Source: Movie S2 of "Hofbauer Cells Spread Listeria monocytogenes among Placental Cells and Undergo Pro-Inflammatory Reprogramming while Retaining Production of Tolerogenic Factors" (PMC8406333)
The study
The authors isolate Hofbauer cells (HBCs), the fetal macrophages of the placenta, from healthy human term placentas, infect them in culture with the bacterium Listeria monocytogenes, and study how the cells and the bacteria affect each other.

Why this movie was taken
It shows HBCs treated with IFN-γ/LPS for 24 h before infection; a companion movie shows untreated HBCs. Cells were infected for 30 min (MOI 5) with pactA-RFP L. monocytogenes, which make red fluorescent protein once they reach the host cell cytosol, then kept in medium with gentamicin, which kills bacteria outside cells. Single panel: phase contrast (grey, cells) overlaid with the RFP channel, pseudo-coloured green (bacteria). Z series were taken every 1 min for 120 min with a 40× objective, from 4 to 6 h post-infection; bacterial images were flattened for analysis. The printed clock is in minutes, 00 to 120, with 00 at about 4 h post-infection. The cultures may include a few other placental cells. Scale bar 40 µm.

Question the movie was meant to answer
What do the fluorescent bacteria do over two hours in stimulated HBCs, in number and in position?

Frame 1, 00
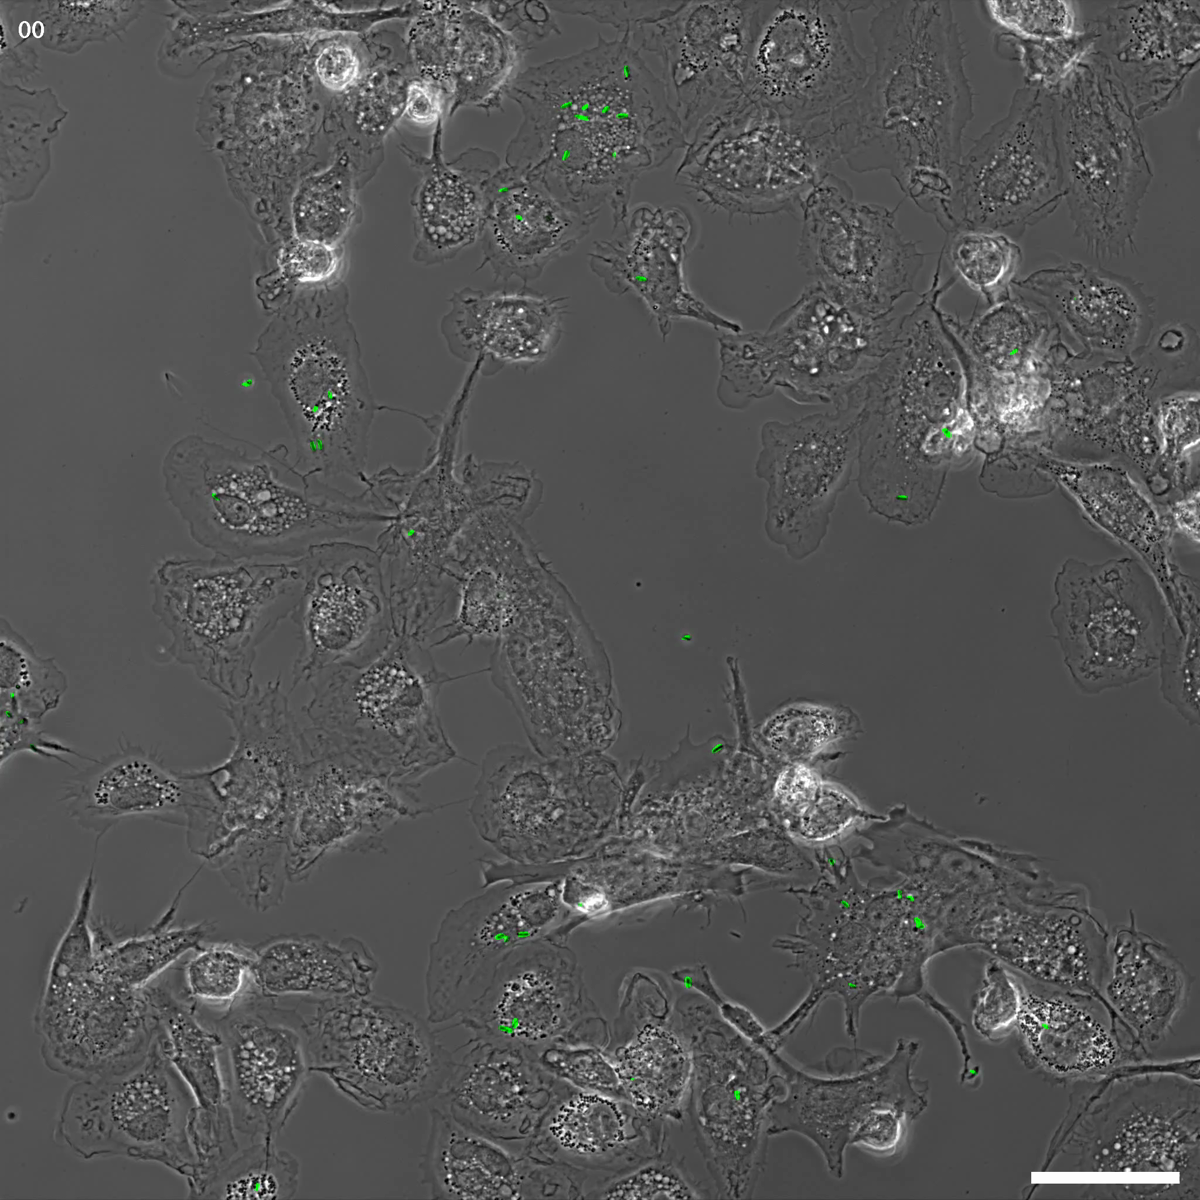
Hofbauer cells, the macrophages of the fetal placenta, engulf microbes into phagosomes that normally acidify, fuse with lysosomes and kill their contents. *Listeria* is known to counter this by breaking the phagosome with listeriolysin O, multiplying in the cytosol, and using ActA to polymerise host actin, which propels it through the cell and into neighbours. The actA promoter driving RFP comes on mainly after escape, so the reporter marks bacteria that have reached the cytosol and leaves most trapped ones unseen. In mouse macrophages, IFN-γ activation leads to rapid killing in the phagosome and prevents escape (PMC1839167); the movie tests whether primed cells hold back the bacteria that do get out.

At about 4 h after infection, escape has already happened in a minority of cells. Most RFP-positive cells hold one or a few rods, some of them clumped or end to end. A broad cell near the top and another at lower right hold about six to eight each, and many cells show none. The hosts look largely healthy: they are spread, with ruffled margins and vesicle-packed centres, though some are rounded and phase-bright, perhaps loosely attached or dying. Two isolated rods lie on bare substrate, possibly left by lysed or retracted cells; because RFP is stable, they need not be alive. One frame cannot show growth or motility.

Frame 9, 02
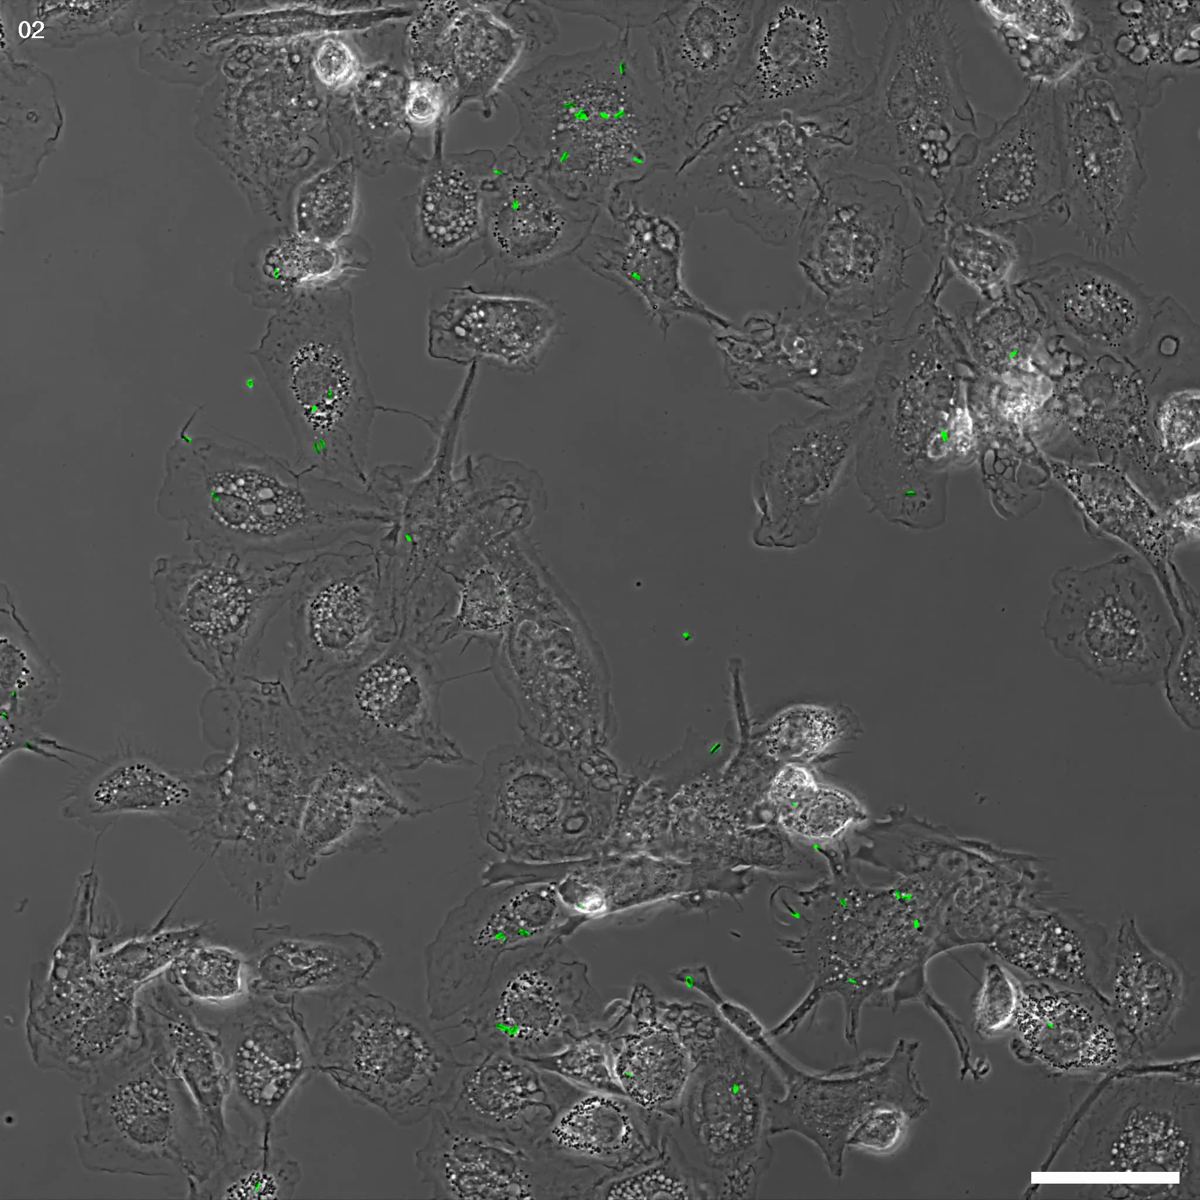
The primed Hofbauer cells are actively remodelling their surfaces, while most of the bacteria they contain barely move. Over two minutes ruffles fold and shift, and clear, phase-lucent vacuoles appear near the margins of several cells, especially around the bright cluster. This fits macropinocytosis, in which actin-driven ruffles close over medium, though vacuoles can form in other ways. One rounded, phase-bright cell above that cluster flattens, so my earlier "loosely attached or dying" does not fit this one; it is probably alive and respreading.

The rods in the broad cell and in most other infected cells stay close to where they were, so most are not travelling long distances on ActA-driven actin. A few rods do shift at cell edges, and one appears beside a thin filament next to a left-hand cell. Drift, capture or a moving protrusion could explain these as well as actin propulsion. Rods on bare substrate only turn or wobble, as tethered bacteria do. Two minutes is too short to judge growth.

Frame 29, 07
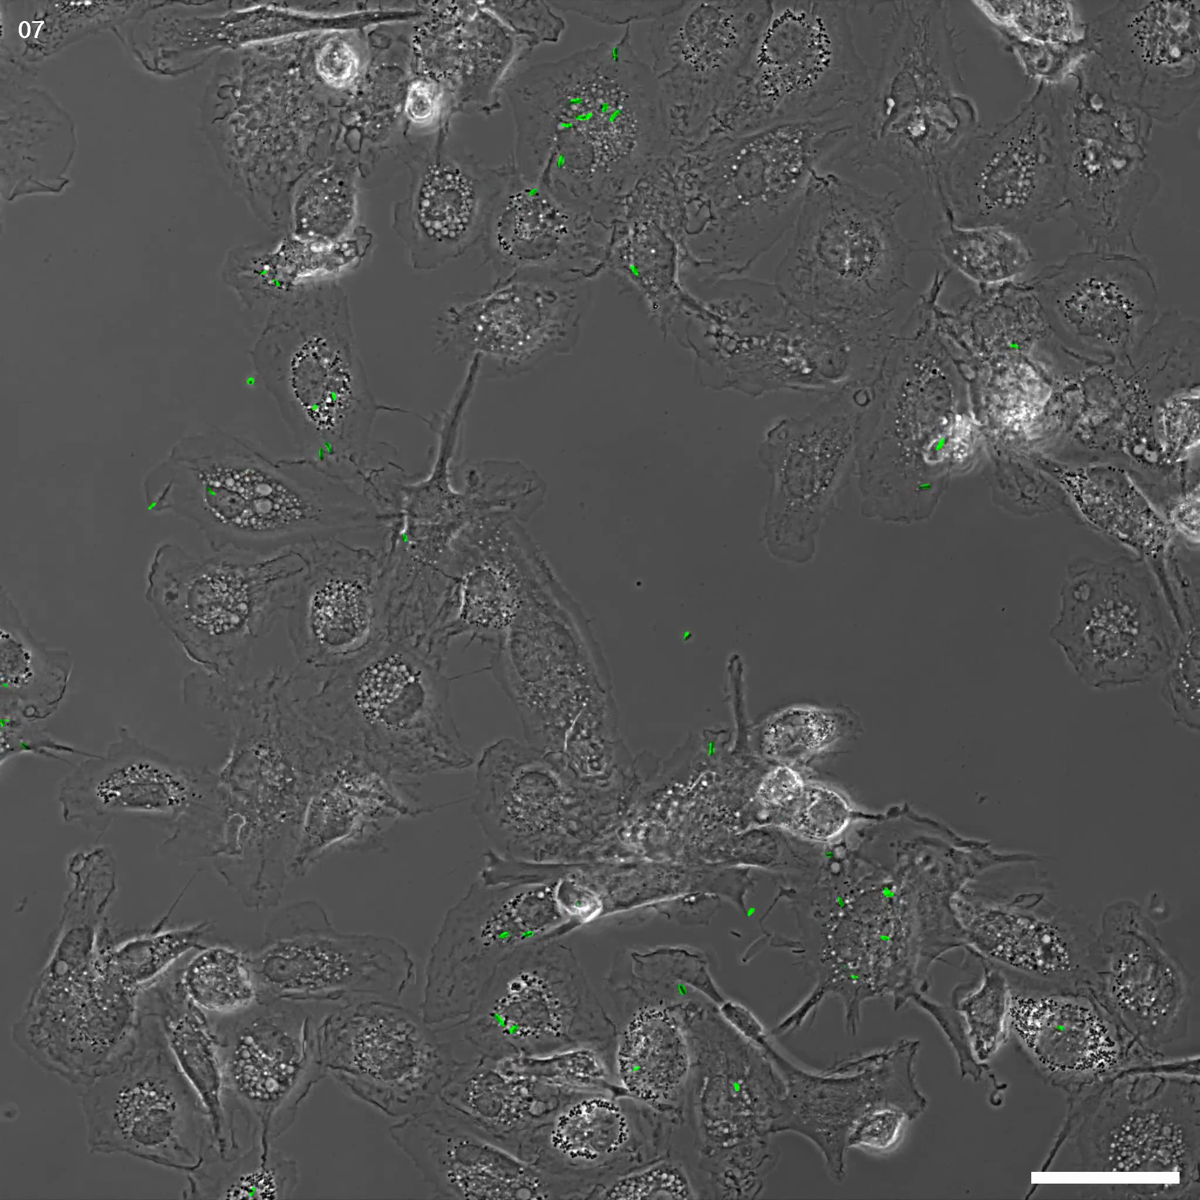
A minority of the bacteria are mobile, in places that fit actin-propelled *Listeria*. Beside the broad infected cell at lower right, rods sweep through the open gap from minute to minute, next to thin, bending filaments that reach out from the cell margin. At the left-hand cell, the rod on the filament ends about 20 µm away, at the cell's outer tip. Both fit ActA-driven protrusions, a bacterium at the tip with an actin tail behind it, but host filopodia or retraction fibres carrying a rod would look similar. So some rods I described as on bare substrate are probably tethered to cells; the two isolated ones do stay put.

Most rods in the upper broad cell only shift and reorient, and their number is roughly constant, as expected in five minutes.

The hosts keep spreading. Several marginal vacuoles have vanished and thin lamellae replace them, which suggests flattened ruffle folds or quickly shrinking macropinosomes.

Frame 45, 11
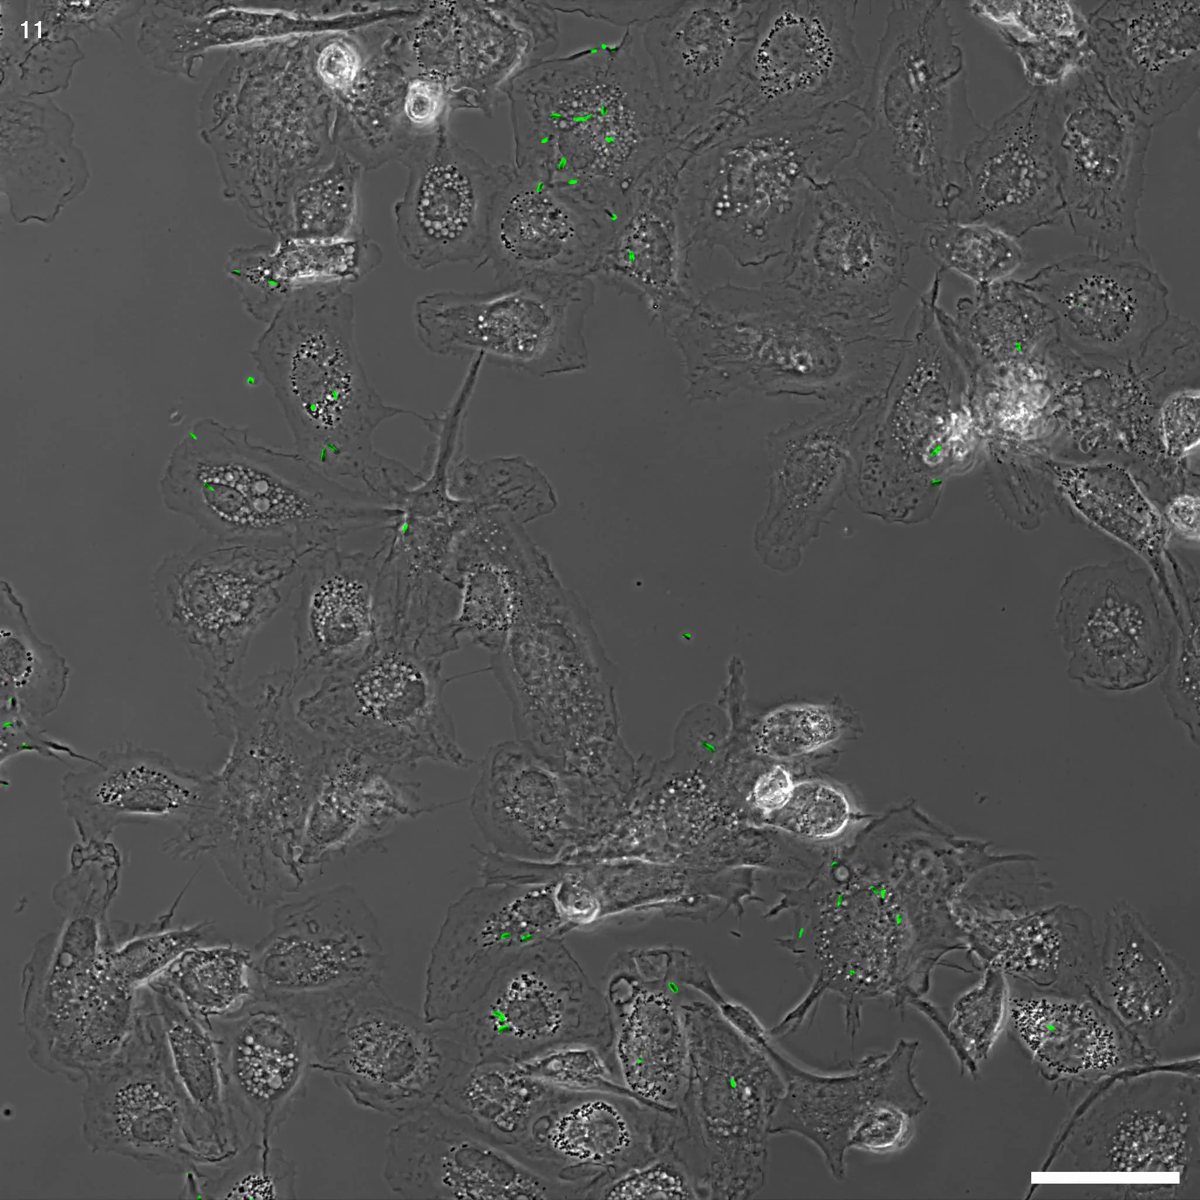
Some cytosolic *Listeria* in these primed Hofbauer cells are travelling through their hosts, which strengthens the case for ActA-driven motility. In the upper broad cell, rods that were clustered around the centre are now scattered toward the periphery. A few lie along its upper margin, and others sit near the border with the cells below. One rod leads a dark tail away from the broad cell toward the elongated neighbour, moving about 7-8 µm in the last minute. It has just reached that cell's edge, so uptake is not yet shown.

At the left-hand cell, the rod first sits on an outward filament, then shifts about 20 µm along the margin within roughly a minute, and then slows. That is faster than the average of about 4 µm per minute measured for actin-propelled *Listeria* in cell extract (PMC2699634), and the margin retracts at the same time, so a swinging protrusion could have carried it.

In the lower-right gap, several dark filaments show no visible link to a cell, so my "reach out from the cell margin" was too firm; detached protrusions or non-fluorescent bacteria are possible.

Rod numbers show no clear rise. The hosts still ruffle, and a large, probably macropinocytic vacuole forms in one infected cell below that gap.

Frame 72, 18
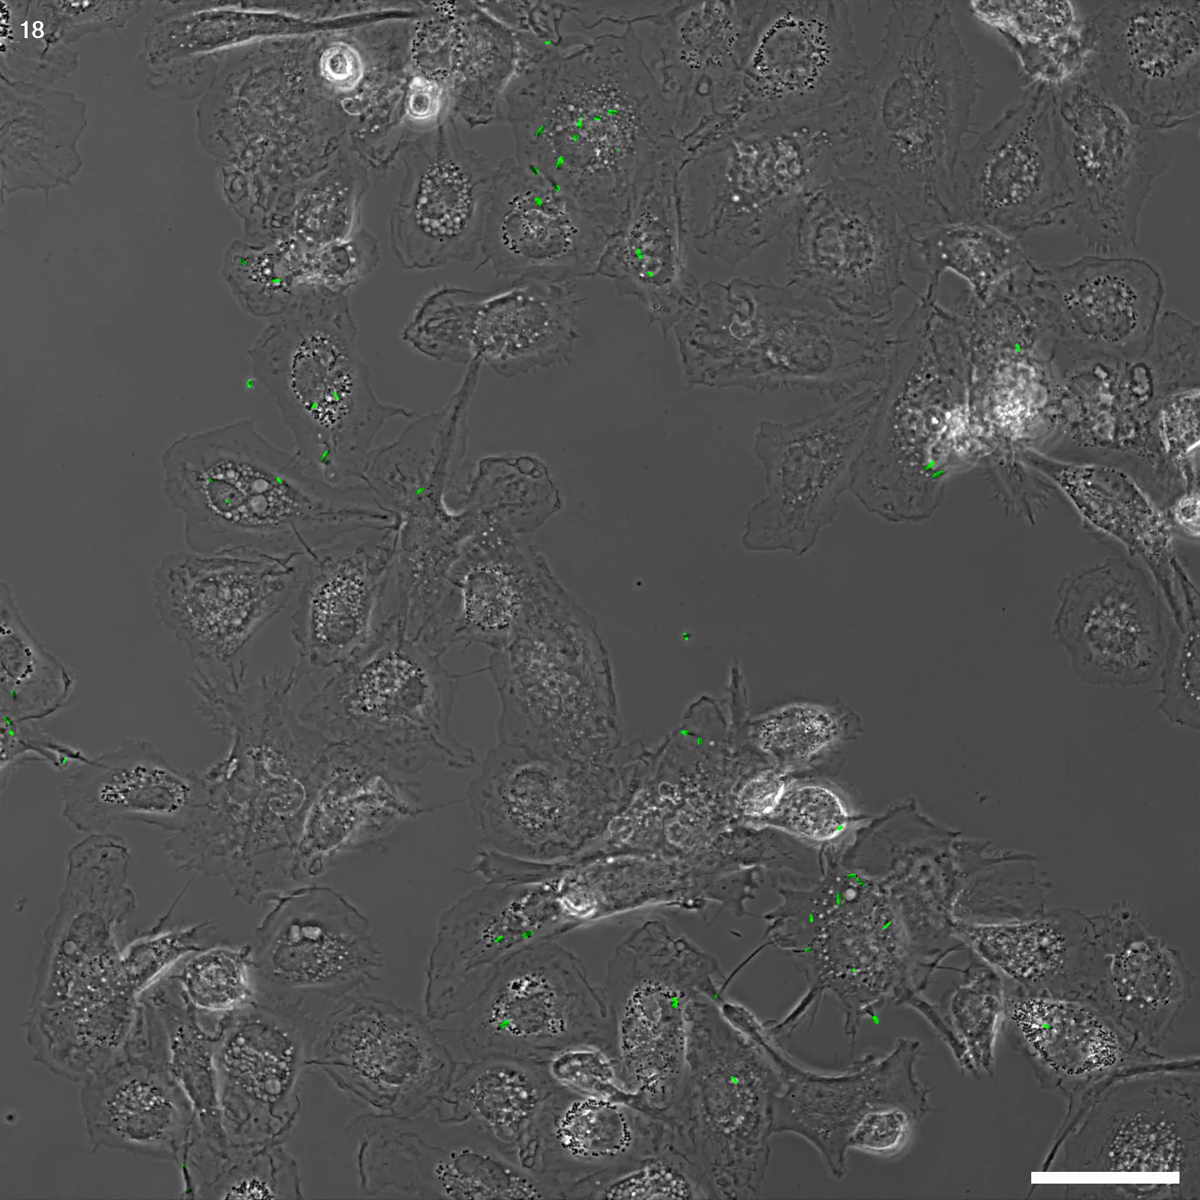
*Listeria* are now reaching a neighbouring primed Hofbauer cell, the clearest sign yet that ActA-based motility works in these macrophages. In the upper group, the tailed rod that left the broad cell arrives at the elongated neighbour by clock 12, merges with the resident rod at 14, and from 15 two separate rods sit among that cell's vesicles and stay there. Overlap is still possible, but a rod that arrives, slows and keeps its place beside the nucleus fits transfer better.

The lower-right broad cell drives out long, thin protrusions. In its gap, a rod leads a dark filament that loops around 15-16 and straightens by 17. By 18 a filament about 30 µm long reaches the process of the cell below, with a rod at its far end. A rod also leaves the lower margin on a short curved stalk that swings from side to side. A bacterium at the tip with actin behind it explains these best, and in other cells a neighbour can engulf such tips. Here there is contact, but no proven uptake.

The left-hand cell's marginal rod passes into its lamella at 12 and is then lost from view, while the rods in its centre rise from one to three. Inward movement, new reporter expression or division could explain this.

Across the field, RFP-positive rods show no clear rise: spread is more evident than growth.

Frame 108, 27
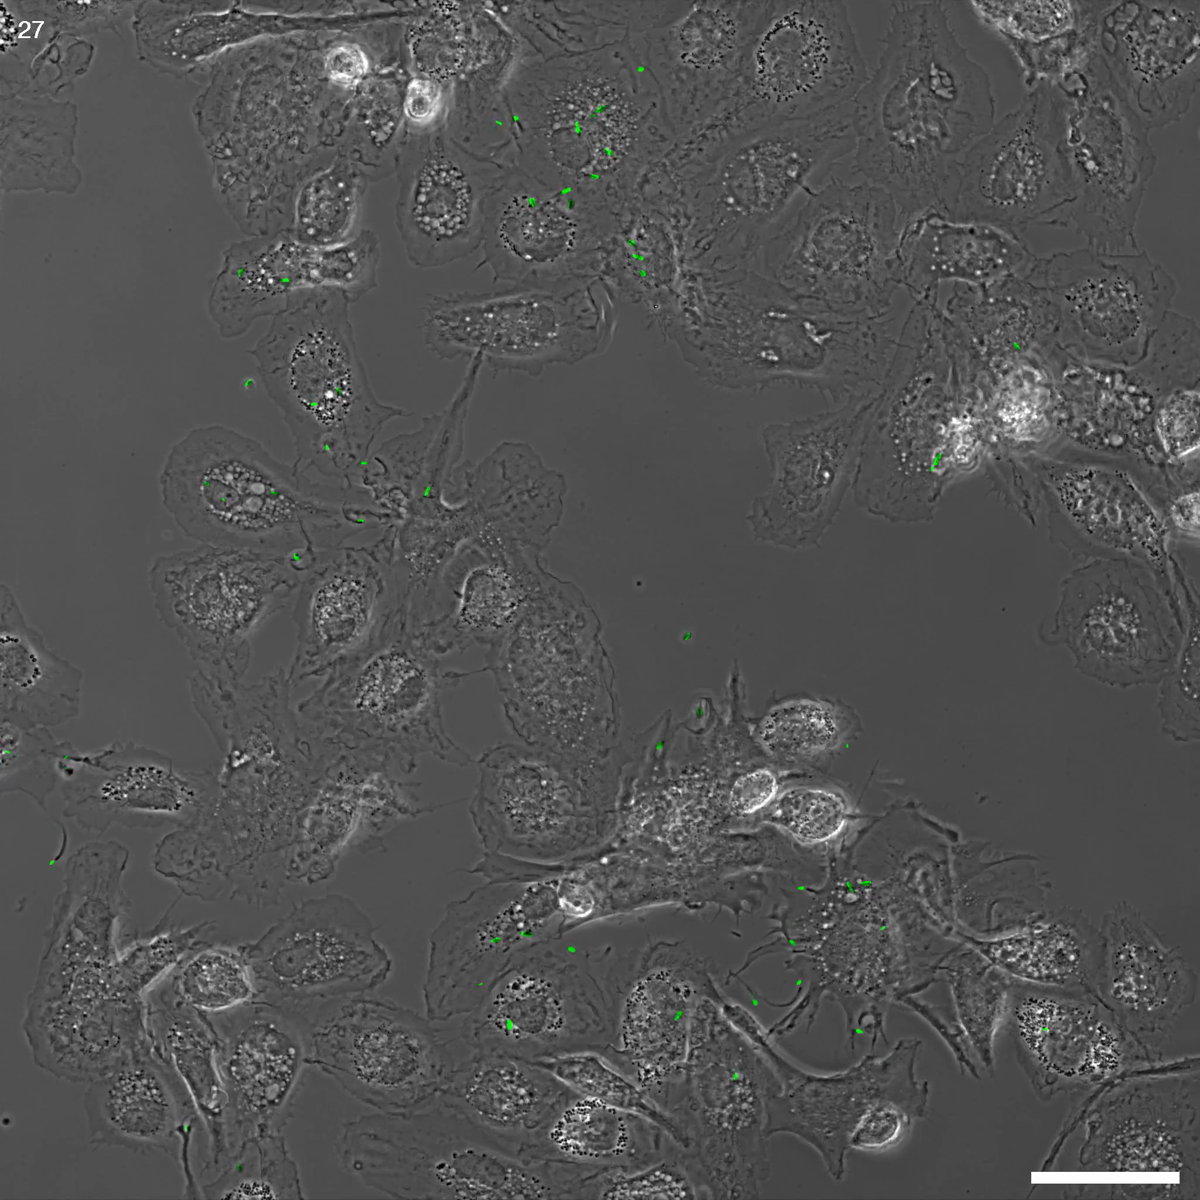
The cytosolic *Listeria* are now leaving several primed Hofbauer cells, so export is not confined to the lower-right broad cell. From a rounded, phase-bright cell just above it, a rod waits at the margin, then pushes straight out at roughly 4-7 µm per minute with a dark stalk trailing it. This sequence of bacterium first and stalk behind fits ActA-driven protrusion much better than a filopodium picking up a rod. The stalk then fades from view. A faint rod later appears at the neighbouring cell's edge, possibly the same bacterium, but uptake is unproven.

The left-hand cell also exports: a rod leaves its lower margin at 22, loops on its filament, and by 27 presses into the upper edge of the cell below. In the upper group, another rod runs toward the elongated neighbour and reaches it at 24, so that cell now holds three. A cell at the far-left edge sends a similar rod outward on a curved filament.

Some contacts fail. Under the lower-right broad cell, a straight protrusion touches the cell below at 19-20, curls, and its rod swings back by 21. Such bending may come from compression of a growing actin tail held at both ends.

Spread still exceeds any clear growth in number. The hosts keep ruffling, so infection has not visibly disabled them.

